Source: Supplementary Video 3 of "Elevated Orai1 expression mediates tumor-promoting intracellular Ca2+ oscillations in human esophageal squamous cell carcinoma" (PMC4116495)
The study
The authors examine store-operated calcium entry (calcium influx through Orai1 at the plasma membrane) in esophageal carcinoma and non-tumorigenic epithelial cell lines, using channel blockers and Orai1 knockdown.

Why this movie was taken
It is part of the channel-blocker test. Live cultured KYSE-150 carcinoma cells are loaded with the calcium indicator Fluo-4-AM (3 µM; brighter when intracellular calcium rises) and treated with a blocker, probably skf-96365 (20 µM); 2-APB (50 µM) was also used. Whether the drug was added before or during filming is not stated. Single panel, apparently false-coloured, with no label, clock or scale bar. 20X objective (NA 0.75), 37 °C, 5% CO2, culture medium without phenol red. The frame interval is not given; cells were scored over 10 min of recording.

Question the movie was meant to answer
How does the calcium signal in individual cells behave over time with the channel blocker present?

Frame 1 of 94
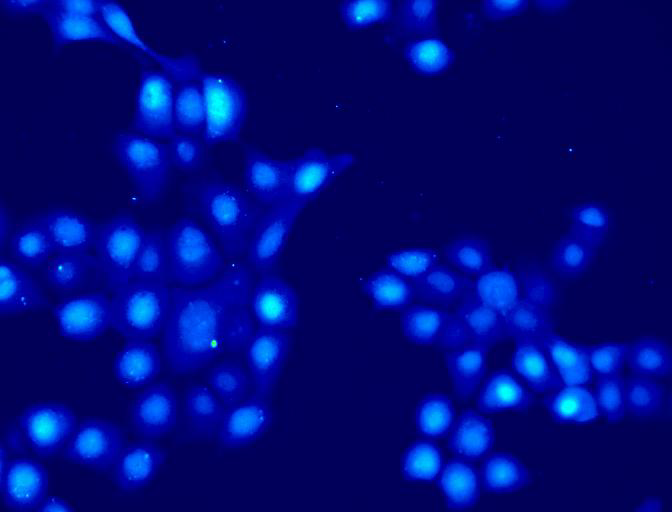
These KYSE-150 esophageal carcinoma cells grow in loose epithelial islands, and each cell sets its own cytosolic calcium by balancing leak and influx against pumping. In the usual store-operated cycle, receptor signalling makes IP3, which releases calcium from the endoplasmic reticulum; STIM1 senses the emptied store and opens Orai1 in the plasma membrane; SERCA then refills the store while plasma-membrane pumps expel the rest. Repeated rounds give oscillations, which run down in many cell types when entry is blocked. The experiment asks whether individual cells still spike with a blocker, probably SKF-96365, present.

At this moment most cells show low to moderate Fluo-4 signal with no cell flaring across its whole body, consistent with resting calcium, though one frame cannot separate rest from the trough between spikes. The signal is strongest over the rounded centre of each cell, probably the nucleus and the thick cytoplasm around it, since Fluo-4 enters nuclei and the flat margins hold little dye. A few cells in the smaller island are brighter; they may have higher calcium, but Fluo-4 is not ratiometric, so heavier loading or a rounder shape would look the same. Small bright puncta in some cells are probably dye trapped in organelles. Only changes over time within a cell will reveal signalling.

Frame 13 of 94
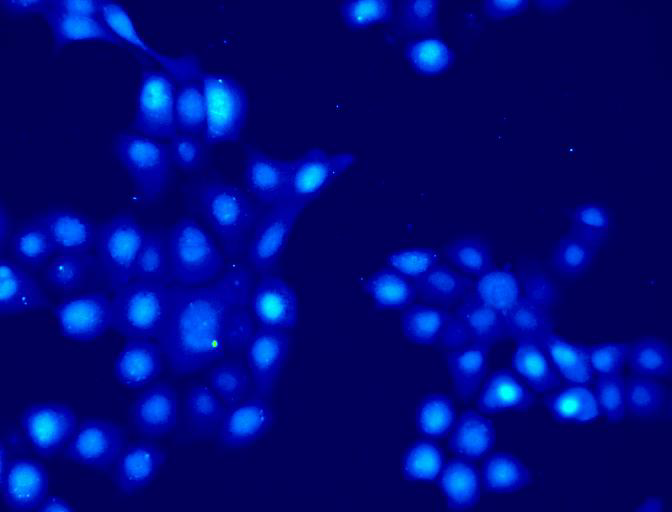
The cells hold their calcium nearly steady over this interval: no cell flares and recovers, no wave passes between neighbours, and the typical Fluo-4 signal falls by only about 4%, a drift that bleaching or dye loss could give. Leak and influx therefore seem balanced by pumping, with no store release large enough to register. The brightest cells in the smaller island stay bright in the same nuclear and perinuclear regions, which argues against their having been caught at the peak of a brief spike. One elongated cell between them does change: its body draws back from its bright neighbour, a gap opens, and the cytoplasm beyond its nucleus dims by roughly a fifth. That loss is slow and comes with a change of outline, so it probably reflects thinning more than calcium leaving the cytosol.

This quiet is what effective block of Orai1 entry would probably produce, because stores that cannot refill cannot support repeated release. In other work, more than half of untreated KYSE-150 cells oscillated spontaneously, about once every 33 s (PMC8836083), so silence in every cell is not simply how this line behaves without an added stimulus. If the 94 frames span 10 minutes, this stretch would hold about two such cycles, still too few to exclude slow oscillations.

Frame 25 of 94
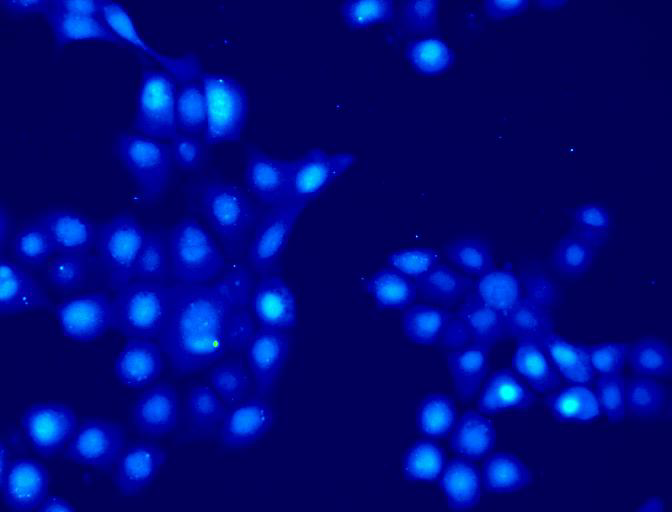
Nearly all the cells keep calcium near their resting balance apart from a slow, shared dimming of a few percent; none flares across its whole body and no wave crosses an island. The exception is the large, spread cell in the middle of the bigger island. Its Fluo-4 signal has been strengthening from the first frames in a patch at one end of the nuclear region, beside its very bright punctum, and is now over a quarter above its starting level. The rest of that nuclear region also gains, by about 14%, while most cells lose signal, and a faint round body is just appearing beyond the cell's opposite end.

A store-release spike would usually be expected to spread through the cytosol and into the nucleus within seconds, so a rise drawn out over 25 frames is probably not one. The cell body may be thickening or gathering dye-bearing organelles there, though a slow, small rise in calcium cannot be excluded; whether the patch fades or spreads should help distinguish them. Nearby cells do not sharpen or brighten with it, so a change of stage focus is unlikely. The silence elsewhere still fits blocked store refilling.

The cell at the end of the short chain leading off the smaller island behaves differently, dimming by almost a fifth, faster than its neighbours. It could be flattening, moving out of focus or losing dye.

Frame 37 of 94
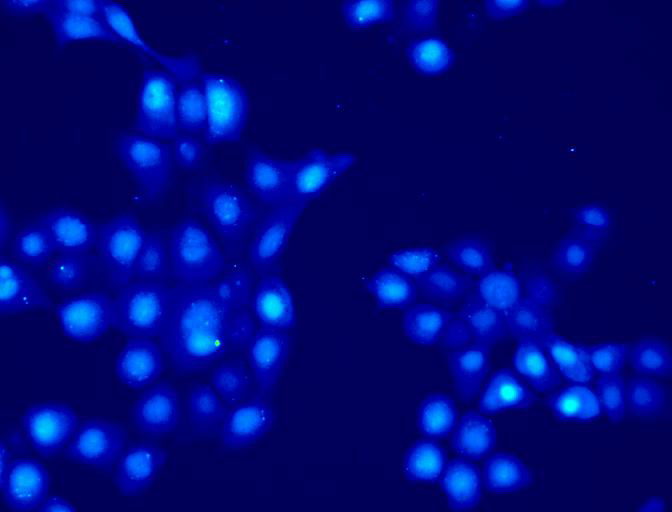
The large, spread cell now makes it less likely that its local patch is a spike of free cytosolic calcium. The patch brightens gradually, reaches a plateau about 40% above its starting level, and draws into a rounded body with a clearer edge, still beside the bright punctum. The small round body beyond the cell's opposite end brightens in step with it, and the rest of the nuclear region creeps up too. Calcium released into open cytosol would normally disperse or be pumped away within seconds. Two rounded bodies growing together at opposite ends of one cell would fit dye-filled lobes or blebs pushed out by a slow contraction of the whole cell, though this is a guess; nuclear lobes moving into focus, or a slow small calcium rise, remain possible.

The other cells show no whole-cell spike and no wave between neighbours, and the brightest cells in the smaller island remain bright, further favouring stable differences in loading, thickness or baseline calcium. The elongated cell among them is becoming mottled, as small dye-poor spots appear in its thinned cytoplasm; these could be vacuoles or other organelles that exclude the dye. The cell at the end of the short chain has lost about a quarter of its signal. Blocked entry remains compatible with this longer quiet, but is not proved by it.

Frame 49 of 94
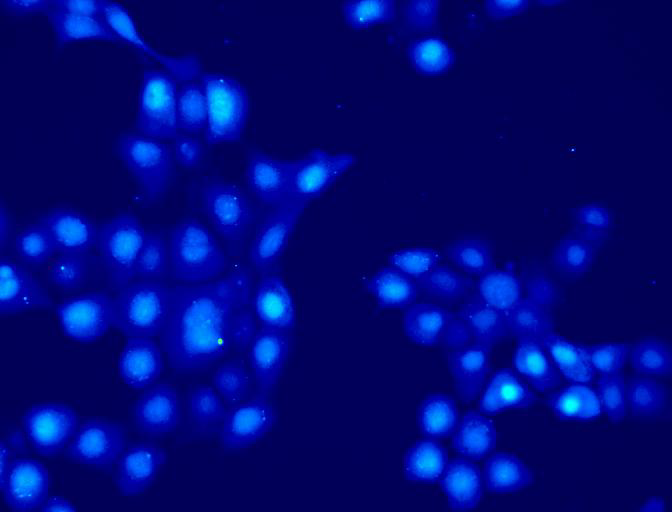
The large, spread cell begins to lose its bright rounded lobe. The lobe's edge softens and it gives back about a third of the signal it gained, so the nuclear region is again one broad body, still somewhat brighter at that end, while the neighbouring punctum persists and shifts outward. The small round body beyond the cell's opposite end fades over the same frames, losing more than half of its gain. A stable, sealed compartment is therefore less likely. Two blebs or thick cytoplasmic lobes that rose and are settling together fit better, perhaps as one slow contraction relaxes; nuclear lobes that turned or changed focus are an alternative. A calcium spike remains unlikely, because both the rise and the loss are slow and the rest of the cell never flares.

The other cells show no spike or wave about halfway through the movie, only a slow dimming that has reached roughly 11% in the typical cell. That makes frequent oscillations unlikely and remains compatible with blocked entry, but without an untreated comparison in the same recording it cannot be credited to the drug. The dimming is uneven, with the end cell of the short chain down by more than a third, so it is not uniform bleaching alone; flattening, focus, dye loss or a small fall in calcium could each add to it.

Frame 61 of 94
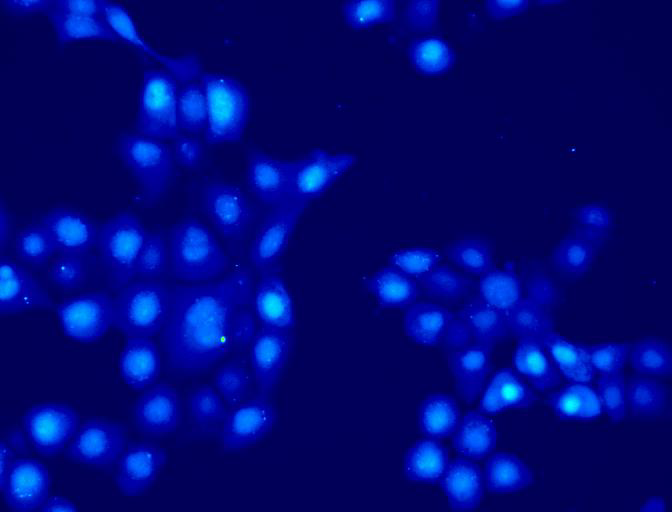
The cells still produce no calcium spike, and no wave crosses either island. Roughly two thirds of the recording has now passed without a visible store-release event, so even fairly slow oscillations look uncommon, though spikes shorter than the frame interval could be missed. Beneath that quiet the typical cell has dimmed by about 13%, and the end cell of the short chain has lost almost half its signal. In the two brightest cells of the smaller island the nuclei are still the brightest part, but the cytoplasm beside them is filling out into a broader, brighter lobe, most clearly in the cell next to the elongated, mottled one. A calcium spike would lift nucleus and cytoplasm together, so this is probably cytoplasm thickening or shifting to one side.

The large, spread cell continues to settle. The last excess signal at the end of its nuclear region fades slowly to the level of the rest or slightly below, the round body at the opposite end has almost gone, and no lobe re-forms. This single slow rise and fall fits a passing change in cell thickness or nuclear position better than repeated calcium release. Its punctum stays intensely bright while creeping outward, so it probably is dye concentrated in a vesicle or lysosome, or stuck to the cell, rather than a calcium microdomain, which would be expected to dissipate quickly once its channels closed.

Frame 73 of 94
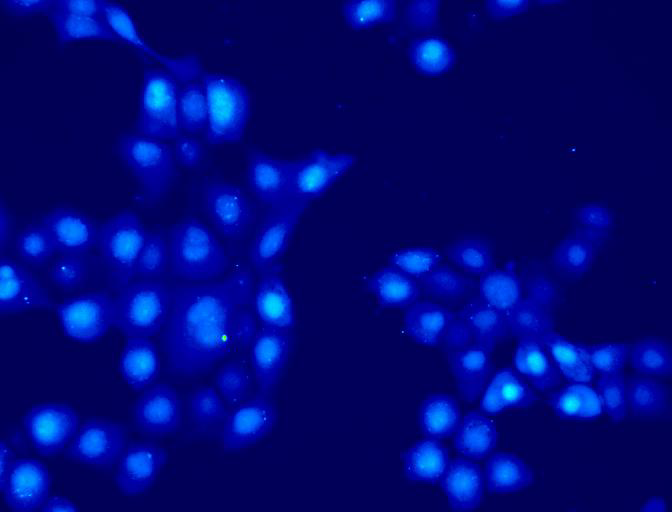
The cells still show no flare, and no wave passes between neighbours in either island. With about three quarters of the frames passed, the quiet fits blocked Orai1 entry, though it cannot show that the drug caused it. The two brightest cells of the smaller island no longer keep a fixed pattern. In the one beside the elongated, mottled cell, the nucleus loses signal while the broad cytoplasm next to it gains; in the other, the cytoplasmic lobe spreads. Opposite changes in two parts of one cell do not look like a rise or fall in its overall calcium, and more likely come from cytoplasm and nucleus changing thickness or position, with some dye leaving the nucleus possible.

At the outer edge of the smaller island, a cell starts to push out a faint small protrusion, first distinguishable about midway through this interval, while its body stays level. It is probably a young bleb or a short process.

The large, spread cell keeps reshaping slowly. Its nuclear region now shows a slight waist, with a rounder end beside the punctum but no return of the earlier bright patch. A change in outline without a flare further favours a nucleus or overlying cytoplasm shifting in shape or focus over calcium release. The punctum remains intensely bright and creeps to a near halt, as expected of concentrated dye.

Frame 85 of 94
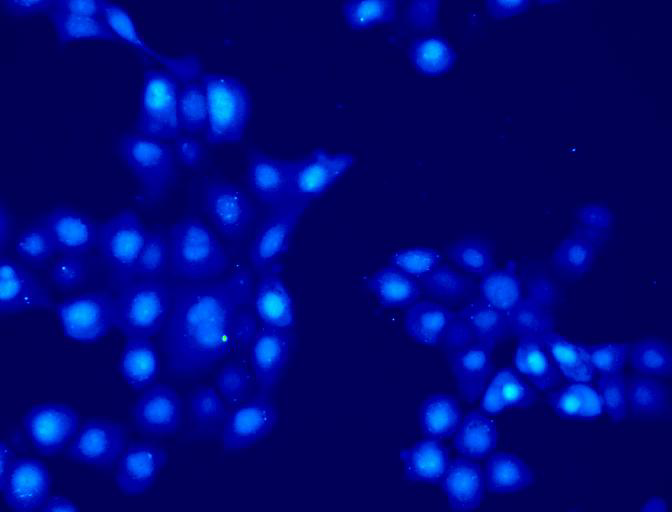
The cells still show no calcium flare as the recording nears its end, and no wave crosses either island. The shared dimming has almost levelled off, with the typical cell losing only 1 to 2% over this interval, so pumping appears to match leak and influx in most of them. Brightness differences between most cells are therefore more likely to reflect dye loading, thickness or baseline calcium than separate phases of a shared oscillation.

The clearest change is in shape. At the outer edge of the smaller island, one cell's faint protrusion roughly doubles in signal while its body stays level, as expected if dye-bearing cytoplasm is flowing into a bleb. The pointed cell at the larger island's tip shows the same kind of shift more gradually: its extension has been brightening since early in the movie and is now over half again above its starting level, although its body has not brightened in step. In the bright cell beside the mottled one, the nucleus keeps fading against its cytoplasm, and the end cell of the short chain now keeps only about two fifths of its first signal.

The large, spread cell keeps its waisted nuclear region with no renewed bright patch, which a lobed or turning nucleus would explain without calcium release. Its punctum has stopped creeping and stays intensely bright, as concentrated dye would.

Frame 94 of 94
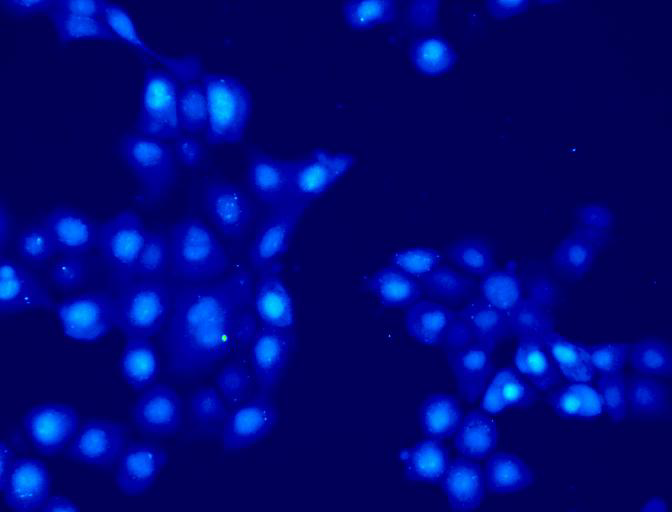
The cells finish the recording without a whole-cell flare or a wave across either island, and the typical Fluo-4 signal ends about 15% below its start.

What changes is local. At the edge of the smaller island, one cell's small protrusion becomes a rounder, brighter knob, nearly doubling in signal in this short interval while the cell body does not brighten. The pointed cell at the larger island's tip keeps reshaping small lobes along its extension. These are probably membrane blebs, where cytoplasm pushes out membrane loosened from the actin cortex, although short protrusions would look similar. Over a small cell at the far side of the larger island, a bright speck that first showed at the cell's edge jumps from place to place and vanishes in some frames while the cell under it hardly changes. Similar specks drift freely in the medium, so it is probably a particle passing over the cell, or less likely a mobile vesicle, and not calcium spreading. The large, spread cell keeps its waisted nuclear region and fixed punctum.

Over the whole movie, then, these cells change shape and dim unevenly without visible calcium oscillations. Untreated KYSE-150 cells have been found to oscillate spontaneously (PMC8836083), so the silence is what blocked Orai1 entry would predict, but only untreated cells filmed under the same conditions could attribute it to the drug.

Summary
KYSE-150 cells set cytosolic calcium by balancing leak and influx against pumping. In store-operated entry, STIM1 senses emptied endoplasmic reticulum and opens Orai1, and the influx helps refill the stores for further release. Fluo-4 would report repeated rounds as whole-cell flashes. No such flash or intercellular wave appeared in any of the 94 frames (roughly 6 s per frame if they span 10 min). The typical cell dimmed slowly by about 15%, fastest early and almost level by the end, which could be bleaching, dye loss or a small fall in calcium. The dimming was uneven: some cells kept their level, while the end cell of the short chain off the smaller island lost about 60%.

The other changes were local and slow. In the large, spread cell, a patch at one end of the nuclear region rose from the start to about 40% above its first level by frames 34 to 37 (about 4 min), while a small round body beyond the opposite end rose with it. Both then faded, largely by frame 61 (6.5 min), leaving a waisted outline by 73 (nearly 8 min). This was probably a change in thickness, nuclear shape or blebbing. A bleb-like knob emerged on a smaller-island cell from about frame 67 and grew until 94, and the pointed cell's extension brightened throughout.

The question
With the blocker presumably present, individual cells show no visible oscillations, only slow drift. The descriptive answer is fairly clear. Flaring cells are obvious in two unlabelled companion recordings from the same study, so such events would have been visible here. In other work, more than half of untreated KYSE-150 cells oscillated, about once every 33 s (PMC8836083); at that rate a 10 min movie would hold some 18 cycles, so the silence is not what untreated cells would be expected to show. What the blocker does is still shown only partly. The movie has no untreated period, no visible drug addition and no store-emptying test; the drug is inferred, and SKF-96365 also blocks TRPC channels (PMC11335422). Spikes shorter than the frame interval could be missed, and unratioed Fluo-4 cannot give absolute calcium or separate a slow, small change from dye loss or thickness.

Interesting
First, two rounded bodies at opposite ends of the large, spread cell rise and fall together (frames 25 to 61), and its nuclear region then becomes waisted. One slow contraction could push out both lobes, or a lobed nucleus in a polyploid or multinucleate cell could be turning. I am moderately unsure, because Fluo-4 does not mark the nuclear boundary or the membrane. A live DNA dye, a membrane reporter and z-stacks would test this.

Second, in the smaller island an elongated cell pulls back from its neighbour and gains dye-poor spots from about frame 37, while a bright cell beside it loses nuclear signal as its cytoplasm gains. The spots could be vacuoles, perhaps from altered endosomes or autophagy, or thinner cytoplasm. SKF-96365 induces autophagy in other esophageal carcinoma lines (PMC11335422), but ten minutes is probably short for that. Confidence is low to moderate. Phase contrast, lysosome dye and LC3 imaging, with vehicle controls, would separate these.

Third, the knob at one smaller-island cell's edge grows steadily for over 25 frames while the cell body does not brighten. It is probably a bleb, reflecting local weakening of membrane-cortex attachment, and could mean motility, drug stress or early death. Typical blebs round up and retract within a minute or two, so this slow growth leaves room for another kind of protrusion. I am fairly confident of protrusion, not its cause. Membrane and actin reporters, annexin V and longer filming with and without drug would test it.

